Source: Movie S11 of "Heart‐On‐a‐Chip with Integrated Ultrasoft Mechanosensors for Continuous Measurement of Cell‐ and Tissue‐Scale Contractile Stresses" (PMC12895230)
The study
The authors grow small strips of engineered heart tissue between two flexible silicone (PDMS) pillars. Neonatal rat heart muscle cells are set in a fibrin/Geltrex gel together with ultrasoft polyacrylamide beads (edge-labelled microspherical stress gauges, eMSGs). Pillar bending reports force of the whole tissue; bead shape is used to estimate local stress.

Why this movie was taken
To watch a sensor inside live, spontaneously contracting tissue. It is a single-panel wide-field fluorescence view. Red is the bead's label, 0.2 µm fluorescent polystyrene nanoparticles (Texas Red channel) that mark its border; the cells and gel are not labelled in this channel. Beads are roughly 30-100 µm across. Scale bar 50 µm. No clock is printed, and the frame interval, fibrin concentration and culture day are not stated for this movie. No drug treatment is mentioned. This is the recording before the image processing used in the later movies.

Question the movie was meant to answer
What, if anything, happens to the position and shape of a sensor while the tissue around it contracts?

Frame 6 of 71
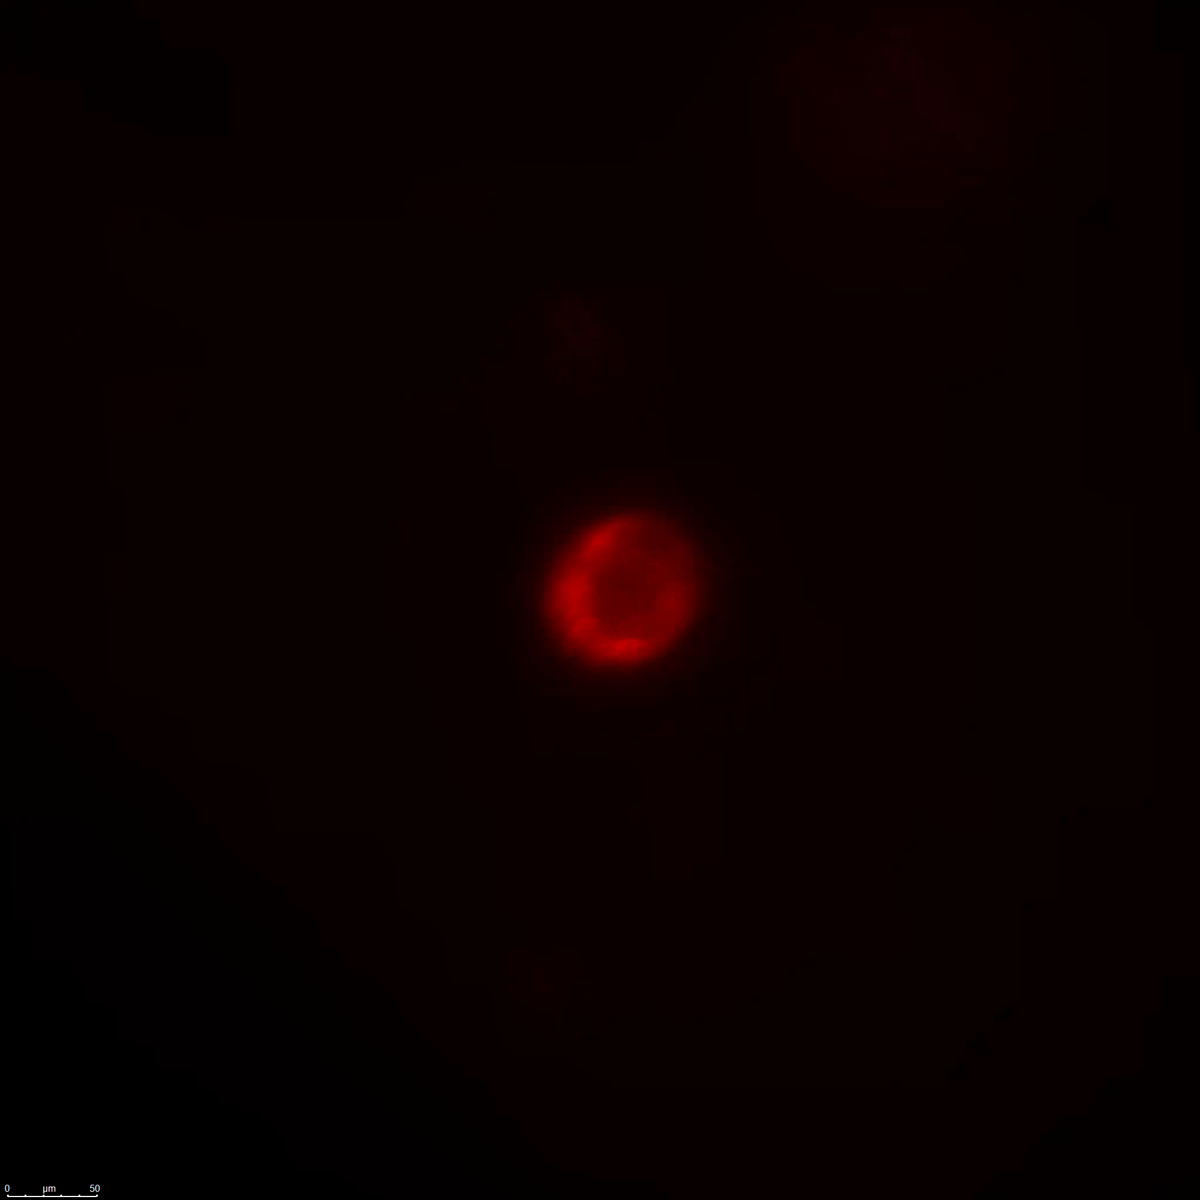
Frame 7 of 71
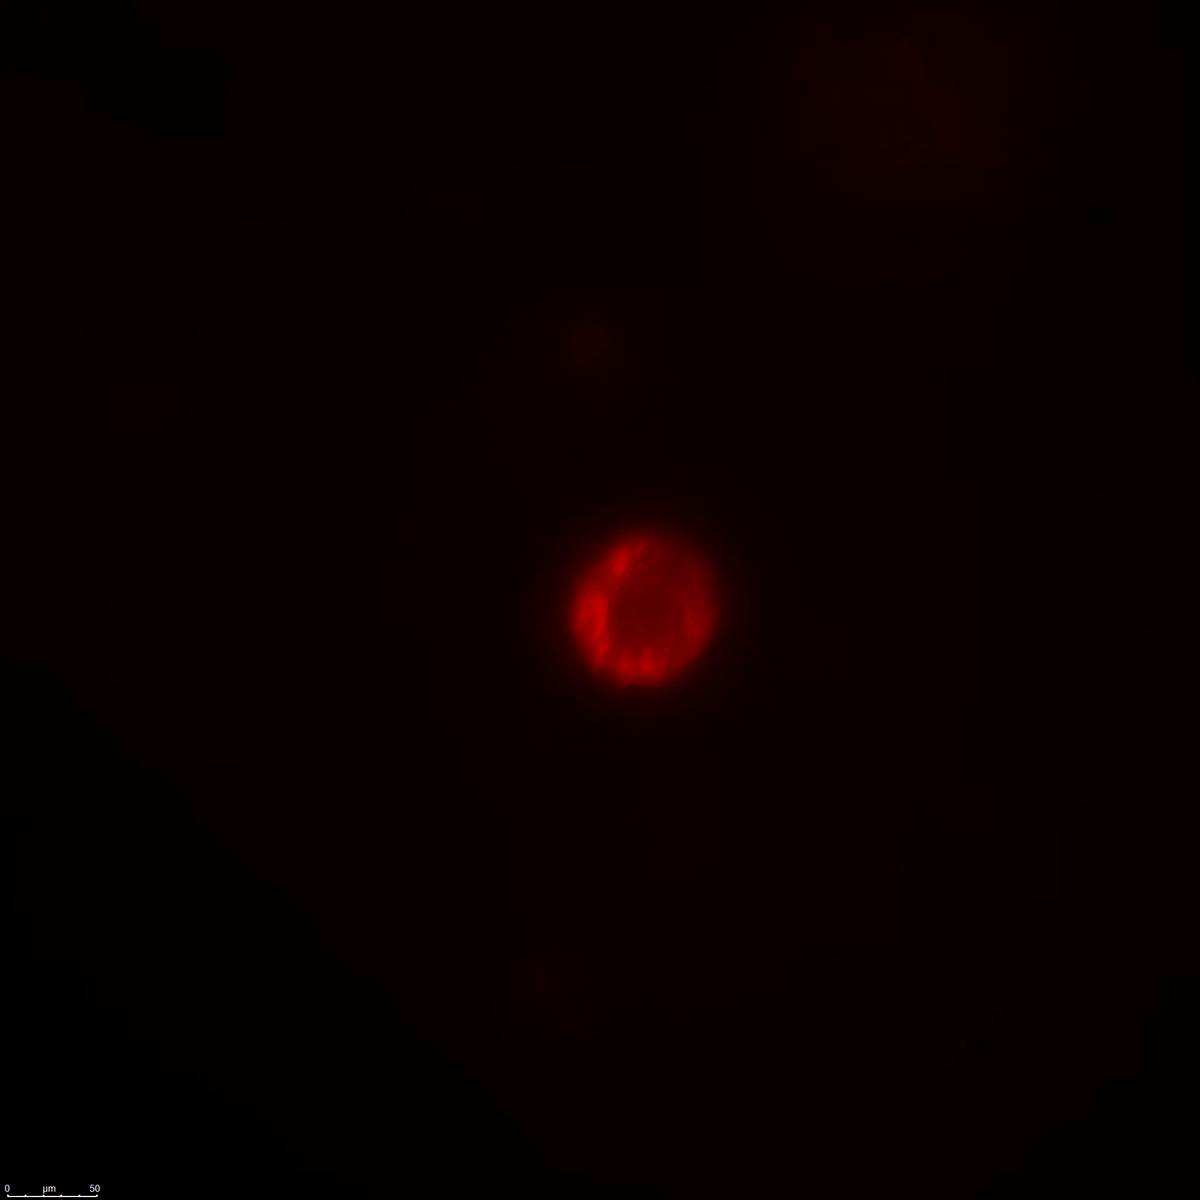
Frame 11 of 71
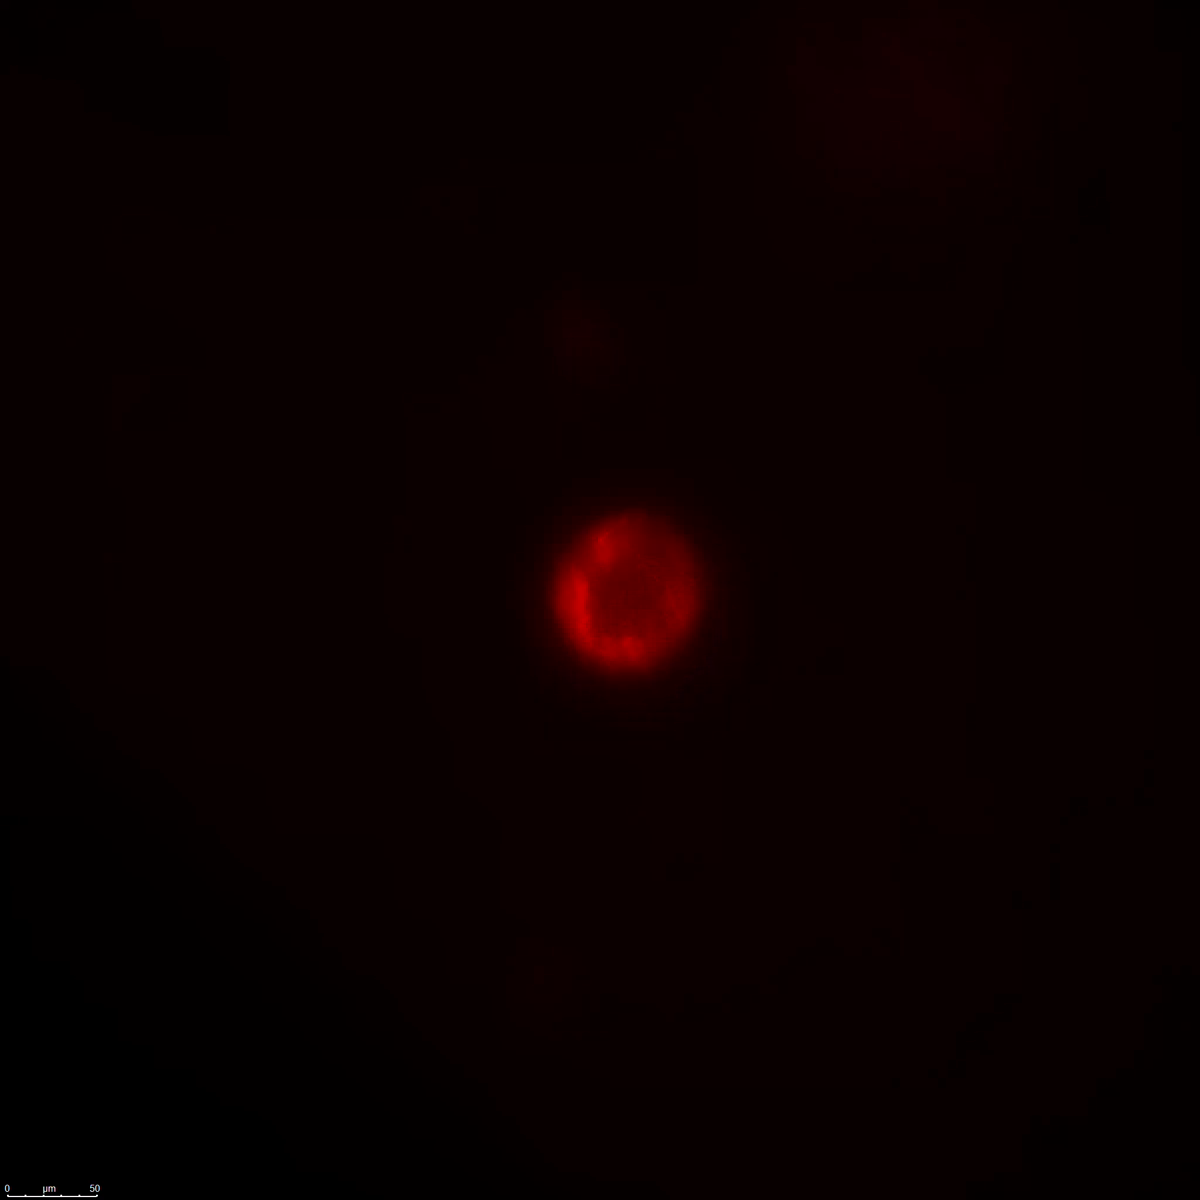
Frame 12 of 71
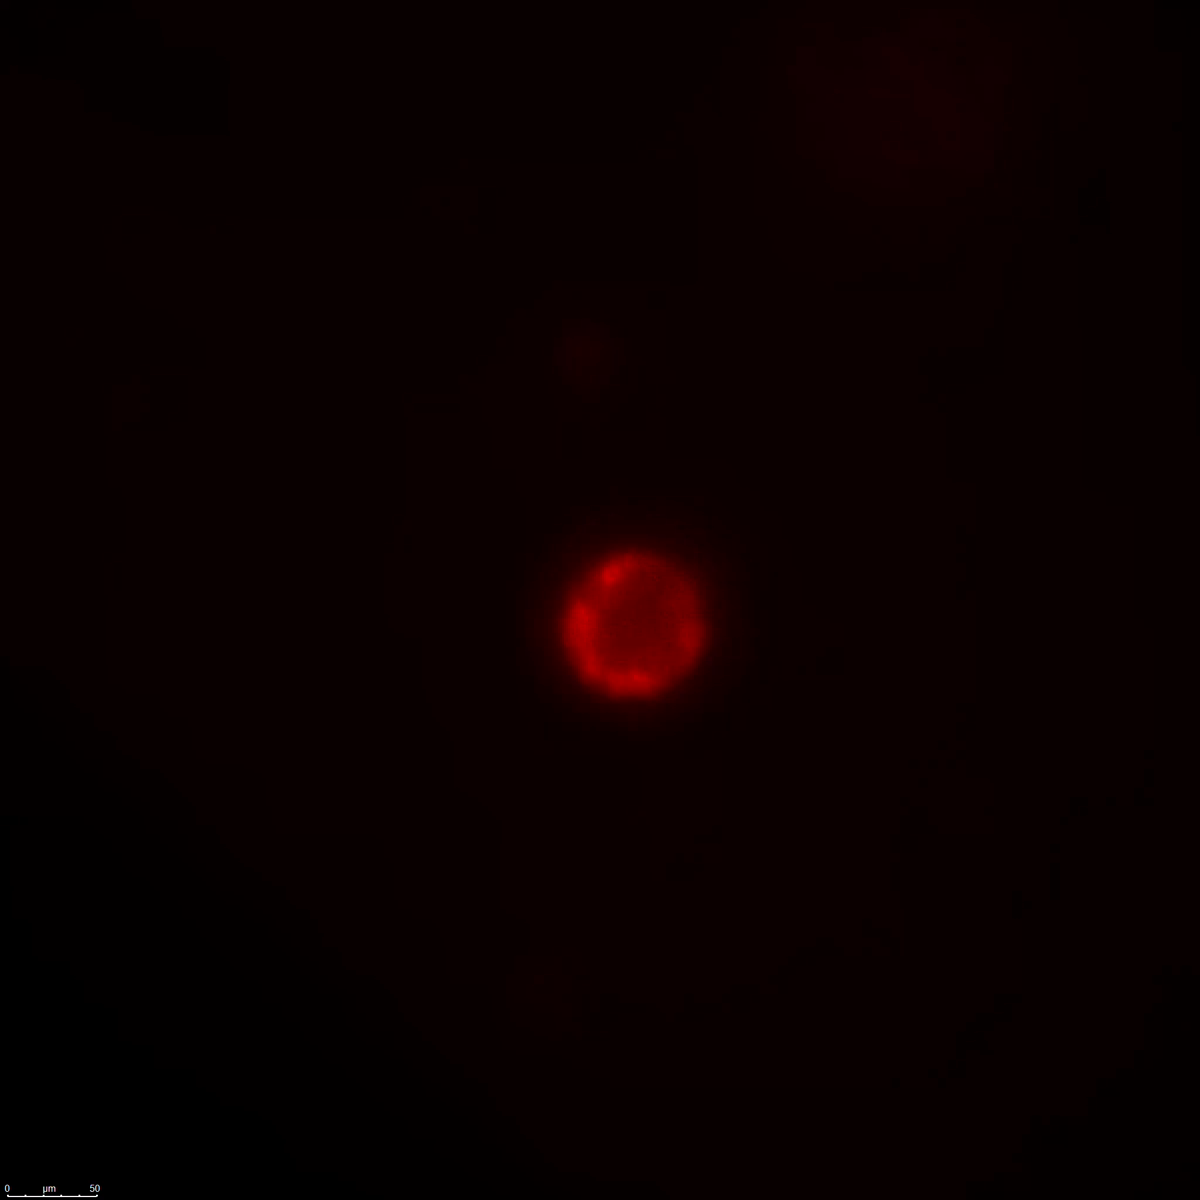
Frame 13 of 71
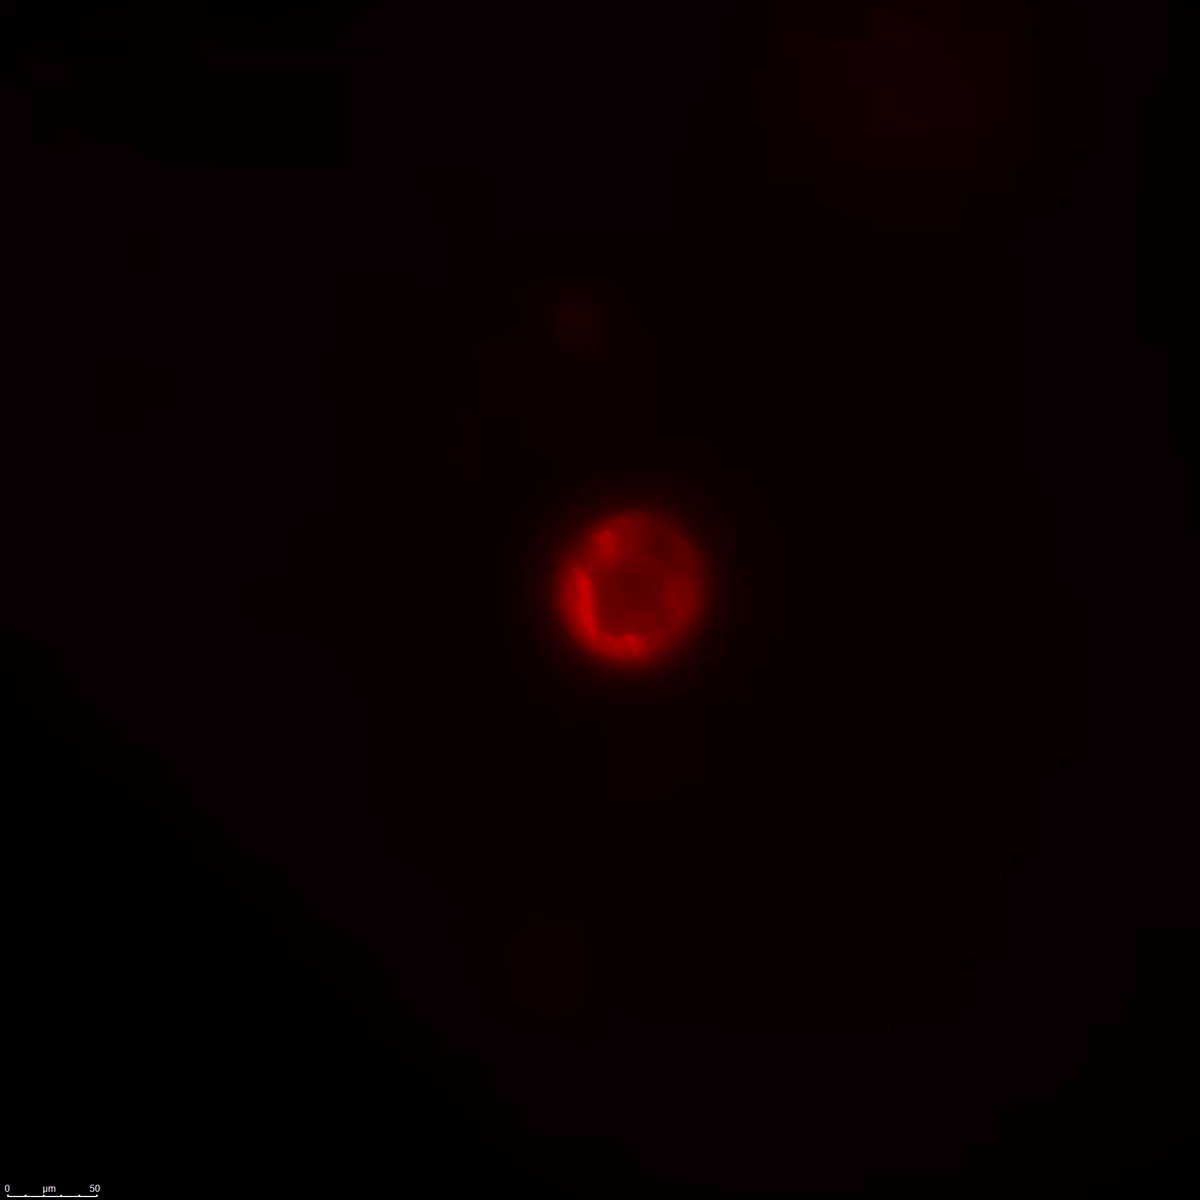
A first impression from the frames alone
The direction of the first pull differs between beats and becomes fixed in the slow regime. The sensor first moves to one side at frame 5, to the other side at frames 17, 33 and 50 (and 42 by the notes), and away from the neighbour at frame 21 by the notes. The slow beats at 33, 42 and 50 share one starting side; the notes place frame 70 back on the side used at frame 5. Established knowledge: the region excited first shortens first and pulls on tissue that is still relaxed. Inference: the first displacement vector may act as a mechanical readout of the trigger site, with a variable source in the fast bout and a stable one in the slow regime. A return to the frame 5 side at frame 70 could mean another change of source, but the movie ends there. Sparse sampling could instead catch different phases of one path.

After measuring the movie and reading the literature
One tissue's heartbeats begin in opposite directions
In one strip of lab-grown heart tissue, five slow beats in a row carried an embedded bead round the same loop starting to the right, but the last of the six began to the left from the same resting place; why is untested, and a different trigger site is one possibility.

A soft bead in beating heart tissue is a passenger, so its first movement tells which way the tissue pulled first. The first reader saw that step change side between beats. Tracking confirms it in this one tissue: of the six beats after the fast bout, five start right (frames 33, 42, 50, 57, 63) and one, the last, starts left (frame 70). In the fast bout frames 5, 12 and 21 start left or down and frame 17 right.

The cause is untested. No electrical signal was recorded with these beads, and no pacing was done.

The obvious worry is coarse sampling, since a beat fills only three or four frames. Motion blur allowed a test because each moving frame records a stretch of path. The five right-starting slow beats fall on one loop within about 1 px on average, so the differences among them are sampling. Frames 70 and 71 sit 5.5-6 px off it. No leftward light is hidden in the five right-starting onsets, though one tenth of frame 70's light would have been detected. The last beat began from the same rest position and after the same interval as an earlier right-starting beat. For close-packed fast beats, incomplete relaxation remains possible, and their loops show no consistent sense.

Three of three other beads move the same way at the same time, so the early pull probably comes largely from outside the view. A change of trigger site is the simplest cause. In the authors' F10 calcium movie, of another tissue, two of seven beats start at the top of the view and five at the bottom left. Against this, none of three bright-field movies changes direction, the S5 calcium movie is too synchronous to judge, and contraction order can differ from excitation order in spontaneous heart-cell sheets. A disturbance of the chip is unlikely but cannot be excluded without a fixed reference.

The paper does not report direction. It says the sensor visibly moves, stabilises the image and plots area; Fig 7F appears to use the constant slow beats. Figs 5, 6 and 7 and the opening frames of S12-S14 show no bead path. The nearest known result is that motion direction depends on paced site in human cell sheets; initiation sites also shift in neonatal rat cultures on PDMS. What is left is a spontaneous case in a tissue strip, resting on one well-tested reversal. Faster imaging with voltage mapping and pacing from each pillar would settle it.

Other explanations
1. Same trigger site, different order of mechanical recruitment (coupling, fibroblasts, calcium load): about 25%. For: described in spontaneous hiPSC sheets. Against: 5 near-identical loops, then an abrupt reversal. Not excluded.

2. Incomplete relaxation or short intervals as the main cause: about 15%, for the fast bout. For: f12 comes one frame after a peak and f24 blends phases. Against as a full account: f5 and f70 start from rest.

3. Stage, chip or pillar disturbance: about 8%. For: the field moves almost rigidly and there is no usable stationary reference in the view. Against: a full contraction follows at once in f71.

4. Coarse sampling of one path: about 5% for f70. For: it does explain the differences among f33, 42, 50, 57 and 63. Against: f70/71 lie off that loop and no left-going light is found, with a control sensitive to 10%. A very brief excursion between exposures is not excluded, though in f70 the bead is compact (blur 9 px) and so lingered.

5. Compression or focus artefact: about 2%. Frames 1-25 are heavily compressed; f70 lies in the cleaner part.

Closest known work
Nearest, PMC7511828 (passages opened): in hiPSC-cardiomyocyte sheets the direction of contraction motion varies with the paced site. Differs: flat human sheets and imposed pacing. It also warns that spontaneous contraction order need not match excitation.

PMC4452796 (passages opened): in neonatal rat monolayers the initiation site changes within 30 s (2.8 sites on PDMS, 1.3 on glass). Differs: calcium mapping, no motion vector.

PMC6895104 (passages opened): several contraction origins in one spontaneously beating tissue. Differs: accumulated over time, no reversal in what I read.

PMC9541716 and PMC6224482: title and opening only.

Left as new: a spontaneous reversal of first pull between beats in a rat tissue strip between pillars, seen with embedded beads in one movie.

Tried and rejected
Tissue-edge tracking in S11 was ambiguous along the straight edge, so it gives no reference. Faint-bead tracking in frames 1-25 rejected for block compression. In S3 my onset detector caught relaxation frames in several beats (for example pillar beats 23 and 48), not counted as reversals. S5 calcium delays are below the frame step. Blind deconvolution was replaced by the segment fit and the light-fraction test with positive control. Loop sense was rejected as a general rule because most fast-bout loops are small or mixed.

